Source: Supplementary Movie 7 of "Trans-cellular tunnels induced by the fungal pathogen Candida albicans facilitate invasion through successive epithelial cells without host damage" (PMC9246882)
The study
The authors add the fungal pathogen Candida albicans to cultured human epithelial cell layers and use live imaging, a membrane-damage reporter and electron microscopy to study early interactions between growing hyphae (fungal filaments) and host cells.

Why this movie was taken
It is the example for Caco-2 cells (clone C2BBe1, an enterocyte model), grown as a confluent layer and infected with wild-type C. albicans (strain BWP17) at about 0.1 fungal cells per host cell. Top left: phase contrast. Top right: Gal-3, eGFP-galectin-3 stably expressed by the host cells; it is cytosolic and gathers as bright local signal where host membranes are breached. Bottom left: CellMask, a dye for host plasma membrane and endocytic compartments, washed out before the fungus was added, so fungal membranes are not stained. Bottom right: composite, Gal-3 green, CellMask magenta. Widefield microscopy, one frame every 10 min; printed clock 0 to 410 min. Imaging began about 2 h after infection; whether clock zero is exactly that moment is unsure. Scale bar 10 µm.

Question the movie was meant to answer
What happens to the host cells, their membranes and the Gal-3 signal over time in the presence of the fungus?

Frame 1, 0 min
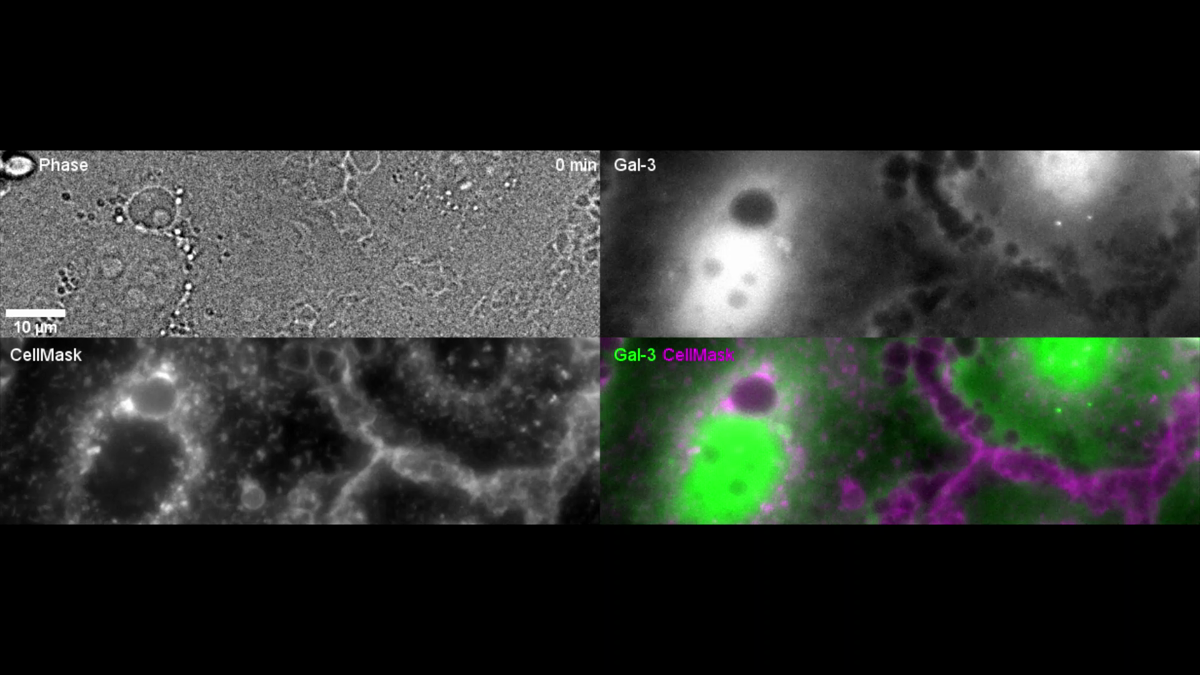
These Caco-2 cells form an intact, living epithelial sheet, and C. albicans has barely entered this field. Enterocyte-like cells normally hold a barrier by sealing neighbour to neighbour, and CellMask traces those contacts as folded borders meeting at a junction between cells. The dye has also been internalised, marking scattered endocytic puncta that crowd around the nucleus.

Galectin-3 is a soluble lectin that binds β-galactoside sugars. These face the cell exterior or the lumen of vesicles, so the reporter should stay diffuse until a membrane breaks and exposes them. Here it fills the cytoplasm and is strongest in two nuclei, with darker spots in one that are probably nucleoli. Nuclear galectin-3 is known from other cells, so this brightness is not damage. A large vacuole beside that nucleus and many small round compartments along the borders exclude the reporter, which suggests their membranes are sealed. Only a few tiny Gal-3 puncta lie near the other nucleus, perhaps background endolysosomal damage.

A refractile oval body at the upper-left corner in phase is probably a fungal cell, but no hypha crosses the cells yet. The experiment asks whether an advancing hypha breaches host membranes, where, and whether the cell survives it.

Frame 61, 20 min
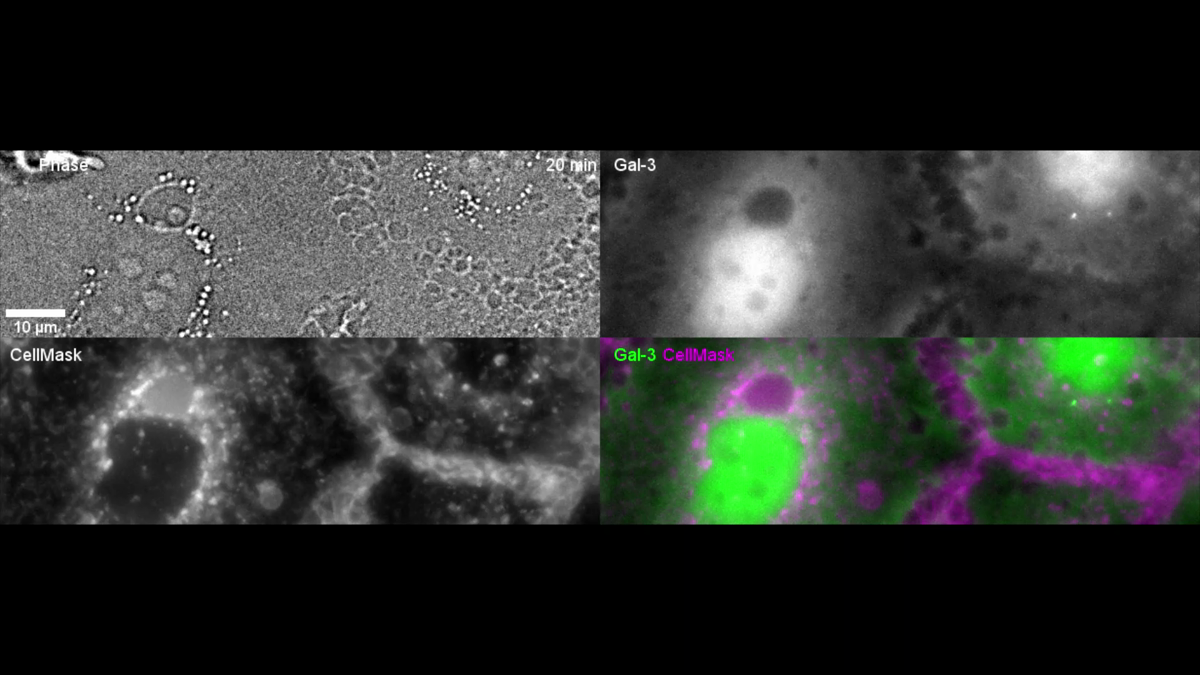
The fungus is probably beginning to extend a filament beside the sheet, while the host cells' membranes still hold. The compact oval body at the upper-left edge has become a longer refractile structure lying along the top of the field, which fits hyphal outgrowth. The whole cell layer also shifts slightly, so some of this may be fungus carried into view, and its length cannot yet be read as a growth rate.

Gal-3 remains diffuse and nuclear, with no new cluster near the fungus. The same few puncta persist by the second nucleus, far from it, supporting background damage rather than infection. The large vacuole still excludes Gal-3 and is rimmed by CellMask-positive endosomes, so its membrane appears sealed. The three-way cell junction also persists. The small compartments along the borders look less distinct, but focus has changed, so their loss cannot be inferred. Any contact so far has caused no detectable breach.

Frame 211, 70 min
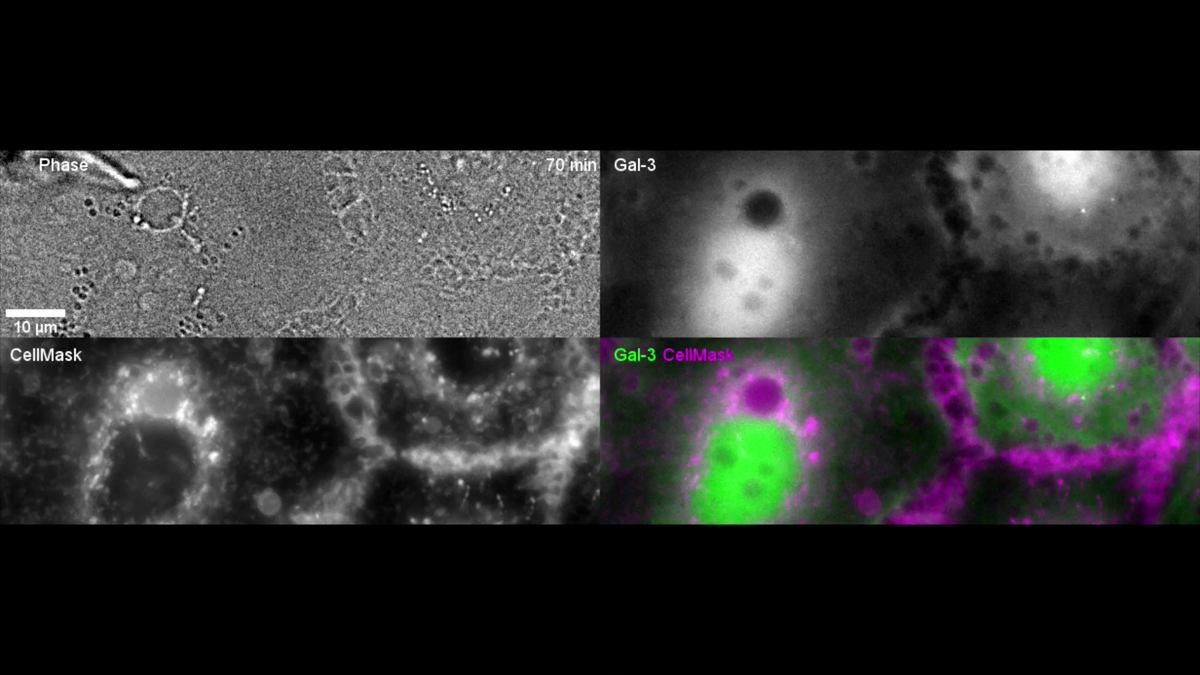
The fungus is now clearly filamentous, and its hypha is growing into the area of the first cell without a detectable breach. Across these 50 min its tapered tip moves several micrometres inward and, in projection, ends beside the large vacuole. Hyphae extend by delivering new membrane and wall to the tip, so this directed advance supports growth rather than drift of the sheet.

Gal-3 forms no cluster or sleeve around the tip, and CellMask shows no distinct host membrane along it. The hypha may lie over or under the cell, or push into a still-sealed membrane pocket; widefield cannot separate these. The vacuole still excludes Gal-3 and looks rounder and slightly smaller, perhaps from fluid loss or remodelling, though focus has shifted.

Elsewhere, CellMask-positive endosomes keep rearranging around both nuclei, consistent with living cells. The small border compartments are distinct again, still excluding Gal-3, so their earlier fading was probably focus.

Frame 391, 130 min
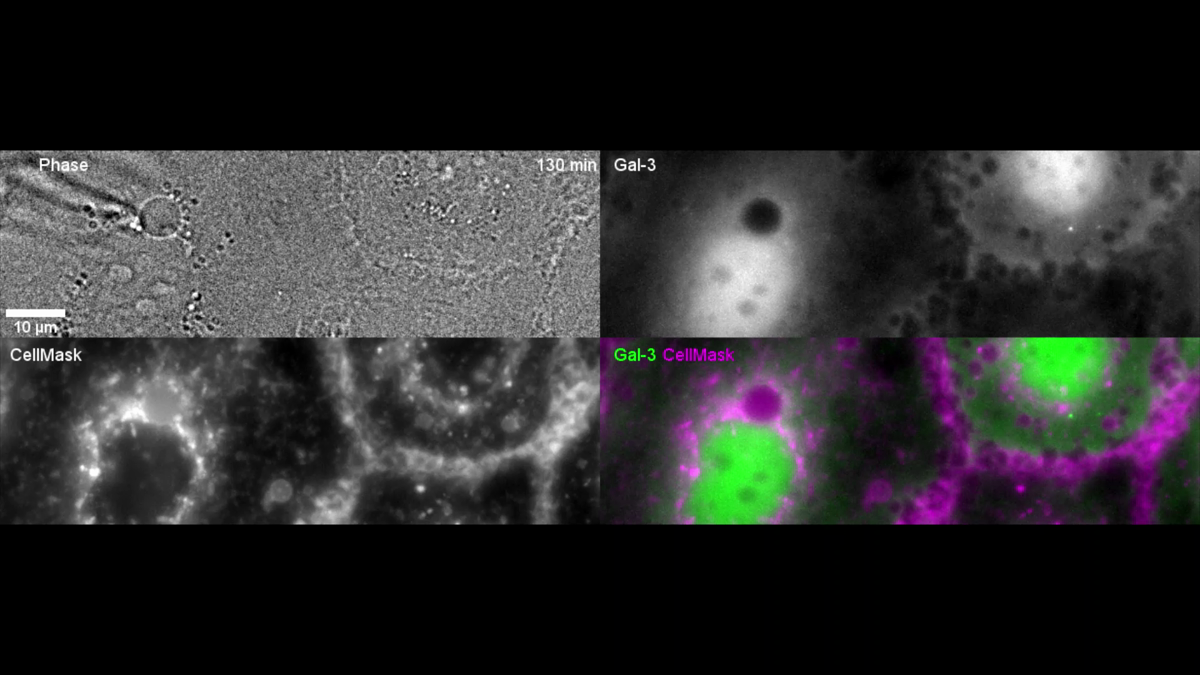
The hypha is probably diving steeply into the first cell beside the large vacuole, so its growth is largely hidden in this view. In projection its tip makes a net advance of only about 5 µm in the hour, shifting from the vacuole's upper flank to its side. C. albicans filaments growing on a surface extend about 0.28 µm/min, or roughly 17 µm per hour (PMC7488538), so growth out of the plane, resistance, or both must account for the difference. The study's three-dimensional view of this same field (Supplementary Movie 8) favours the first: from 100 to 120 min it shows a host-membrane pocket running almost vertically down from the cell's upper side at this spot. Extra filament contours behind the tip suggest other hyphae or a branch.

In the plane filmed here, CellMask resolves no distinct coat, as expected if a vertical pocket is seen end-on among crowded endosomes.

The vacuole remains round and excludes Gal-3, so close apposition has not ruptured it. No Gal-3 gathers along the filament, and the few puncta near the distant nucleus do not increase. Endosomes keep moving around both nuclei and the cell borders persist, so the epithelium shows no retraction or lysis.

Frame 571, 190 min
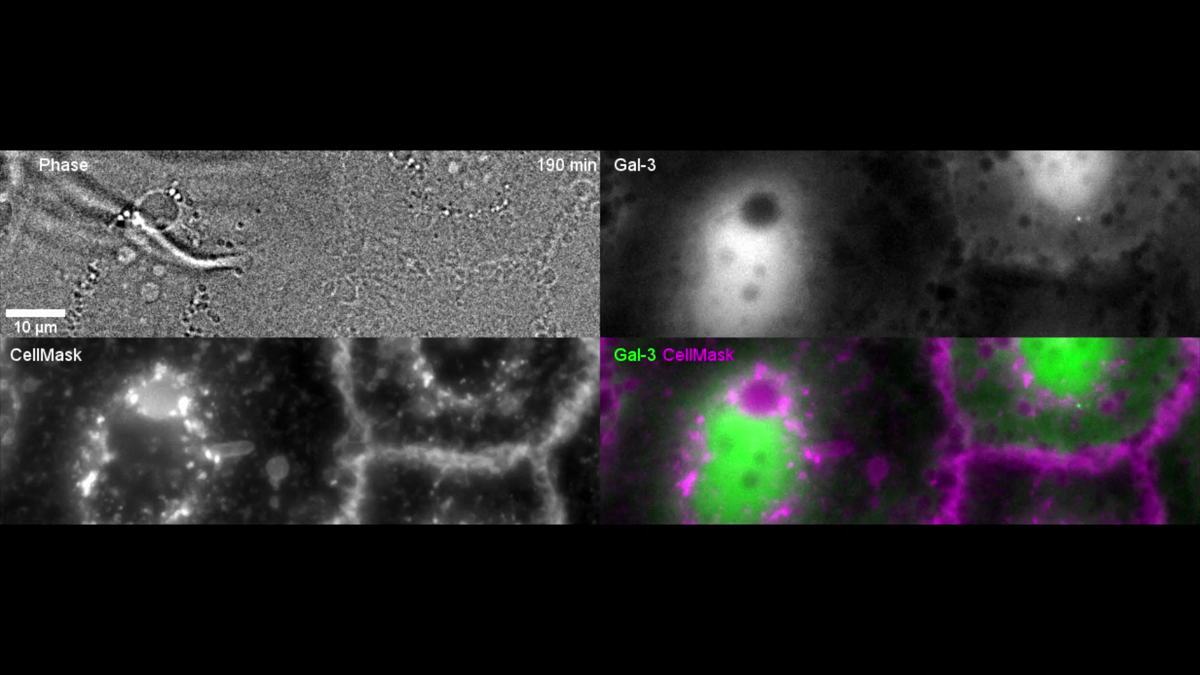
The hypha has turned from its steep entry to a shallower path and is pushing obliquely through the first cell inside a pocket of host membrane. It stays beside the vacuole until about 150 min, then appears past it by 160 min. Part of that jump is probably filament descending into focus, but the tip then advances another 7 µm by 190 min, so growth is real, and it curves past the flank of the nucleus nearest the vacuole.

CellMask shows a small rounded outline at the leading end by about 160-180 min, and by 190 min a clear finger-shaped sleeve where phase places the tip. Because fungal membrane is unstained, this is most likely host plasma membrane stretched or extended around the hypha. The sleeve looks short because only its deep end lies in focus: the three-dimensional view of this field (Supplementary Movie 8) shows a longer pocket sloping down from the vacuole. At 160 min, Gal-3 also shows a faint dark notch along the filament's path, consistent with displaced cytoplasm.

Gal-3 does not gather on the sleeve, and the vacuole still excludes it, so no breach is detectable. Perinuclear endosomes and cell borders persist, supporting survival.

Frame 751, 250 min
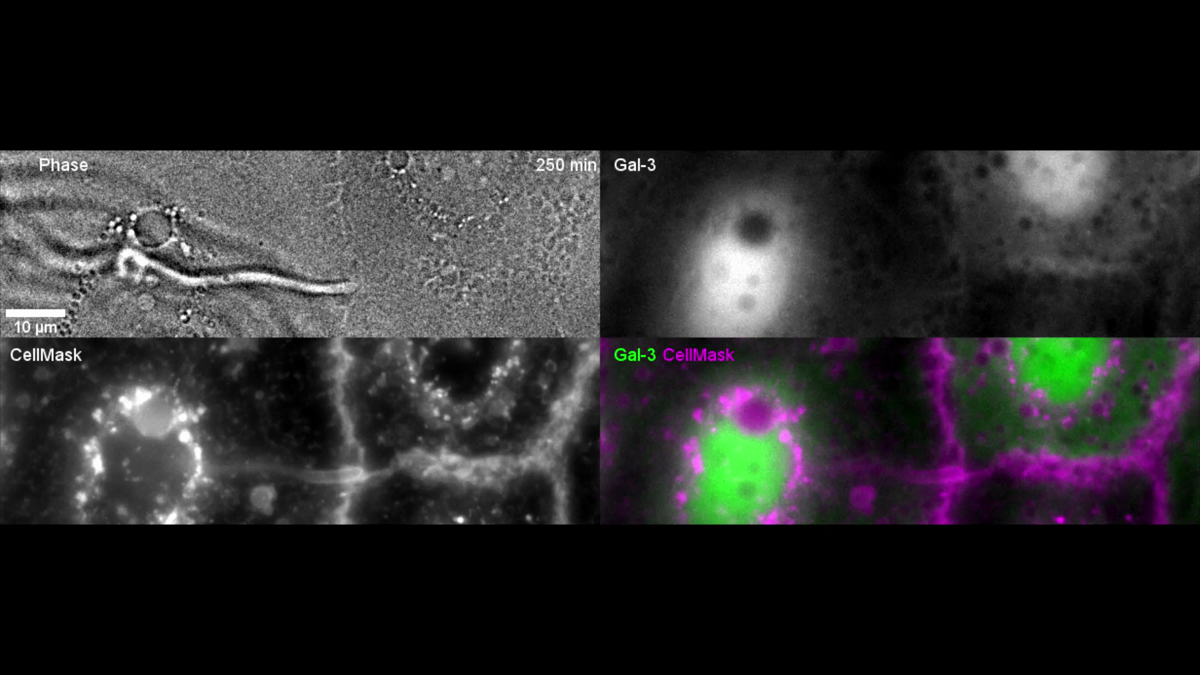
The hypha is tunnelling through the first cell inside a lengthening host-membrane sleeve, and has now reached its far border. Its tip advances about 16 µm from 190 to 230 min (about 0.4 µm/min), barely moves until 240 min beside the border, then by 250 min pushes a few micrometres onto it. The pause suggests mechanical resistance from the junctional cortex.

The CellMask sleeve extends in step with the phase tip and keeps a rounded, closed end, which strongly supports invasion in an intact membrane pocket. The host must supply membrane as it lengthens, probably from plasma-membrane reserves or vesicle fusion; these images cannot tell which. The sleeve dims near the nucleus late on, but the three-dimensional view (Supplementary Movie 8) still shows it there, higher in the cell, so the dimming is mainly a matter of depth.

At 250 min CellMask brightens where the sleeve meets the border beside the three-way junction, consistent with stacked or deformed membranes. The tip may be indenting a neighbour or slipping between cells.

Gal-3 gathers neither along the sleeve nor at this crossing, and the vacuole still excludes it, so about 20 µm of growth has caused no detectable breach. Persisting perinuclear endosomes and a bright nucleus argue against lysis.

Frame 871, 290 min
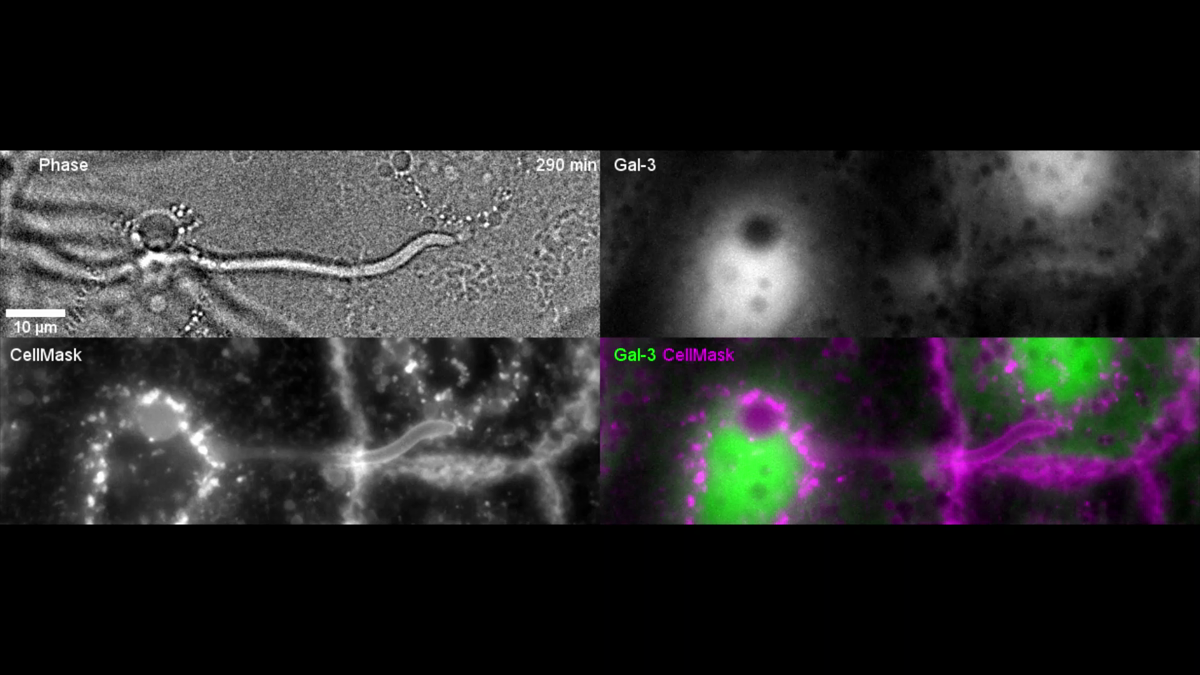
The hypha has crossed the border and is now growing into the neighbouring cell, again inside a host-membrane sleeve. Until 270 min the tip gains only a few micrometres while the border is drawn into a tent with CellMask brightest at its apex, so the junction is resisting and stretching. By 280 min the tip has jumped about 9 µm, as if the border yielded, and it ends by the second cell's perinuclear endosomes at 290 min.

CellMask follows the whole advance with a closed, rounded end, which favours entry over slipping between cells. This sleeve is brighter than the first cell's, perhaps because both cells' membranes are nested around the hypha, though focus contributes. A dark Gal-3 notch along it at 280 min fits displaced cytoplasm. A bright knot of CellMask is left where the hypha crosses, probably compressed membrane of both cells.

Beside that knot, on the first cell's side, a diffuse Gal-3 patch appears at 280 min and by 290 min is brighter than either cell's nearby cytosol. It might be thickened, bulging cytoplasm or early damage; without a sharp cluster, a breach is not established. Both nuclei stay bright. Another, blurred filament now slants across the first cell below the main shaft, without a visible sleeve in this plane.

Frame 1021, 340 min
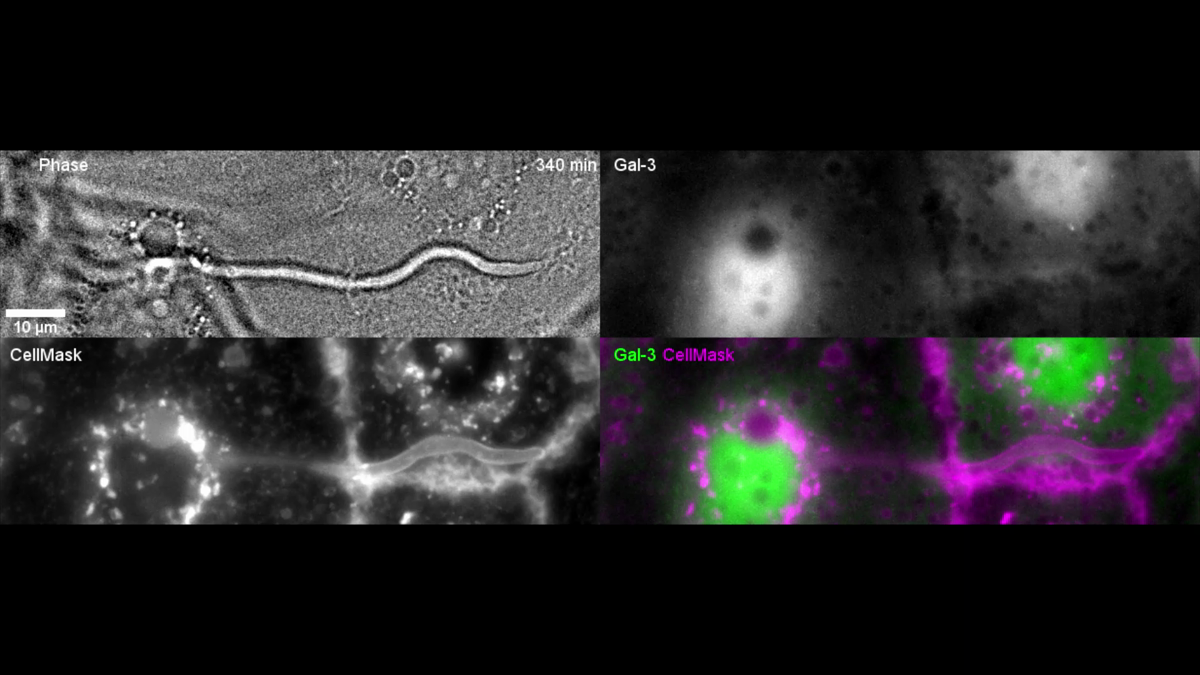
The hypha now tunnels almost the full width of the second cell, and its host-membrane sleeve lengthens with it without a detectable breach along the shaft. The tip advances fairly steadily, about 15 µm in 50 min, without the long stall seen at the first border. It bends away from the nucleus, skirts the perinuclear endosomes and reaches the far border by 340 min, probably steered by local resistance.

CellMask outlines both sides of the hypha, with a closed, rounded end until it merges with border signal at 340 min. From 310 to 340 min a short gap in the Gal-3 signal travels with the leading part of the hypha, as expected if a sealed pocket displaces cytosol. Endosomes touch or overlap its bend, so they could supply membrane, but no fusion is resolved.

The diffuse Gal-3 patch at the first crossing weakens but does not disappear, and the CellMask knot there stays bright. It still forms no sharp cluster, so bulging cytoplasm remains more likely than a large rupture, but slight damage at this deformed border cannot be excluded. Both nuclei stay bright and the vacuole still excludes the reporter, so both cells appear to survive being traversed.

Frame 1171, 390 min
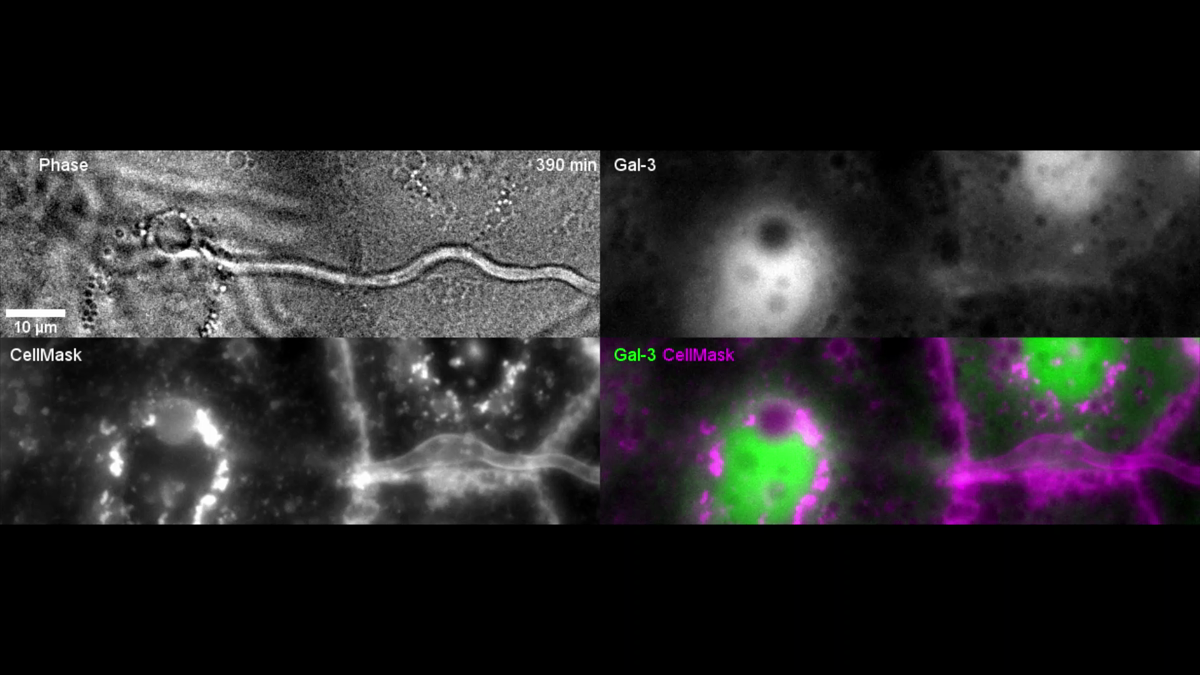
The hypha has passed the second cell's far border into a neighbouring region, probably a third cell, while the sleeve behind it in the second cell begins to balloon. The tip gains about 4 µm by 350 min, when its closed CellMask end already lies just past the border, and it leaves the field by 370 min. This crossing is quicker than the first; an oblique approach near a junction may have met less resistance. Entry into the next cell fits best, though passage between cells here cannot be excluded.

At the bend, the sleeve's two membranes separate from about 2.5 µm apart at 350 min to about 4.7 µm by 390 min, while the hypha itself stays thin and lies against the nuclear-side wall. Fluid entry or added membrane could swell the pocket. A similar ballooning occurs around another hypha in Caco-2 cells (Supplementary Movie 9, 'inflation').

Gal-3 does not line the swollen sleeve. From 370 min, however, a rounded body about 2 µm wide, some 1.5-1.7 times brighter in Gal-3 than nearby cytosol, comes to lie against it. It could be a damaged endocytic compartment or a cytoplasmic bleb. The diffuse patch at the first crossing also strengthens again. Both are weak, and bright nuclei, endosomes and the excluding vacuole support survival. CellMask along the first cell's shaft dims after 360 min, probably through focus or dye loss.

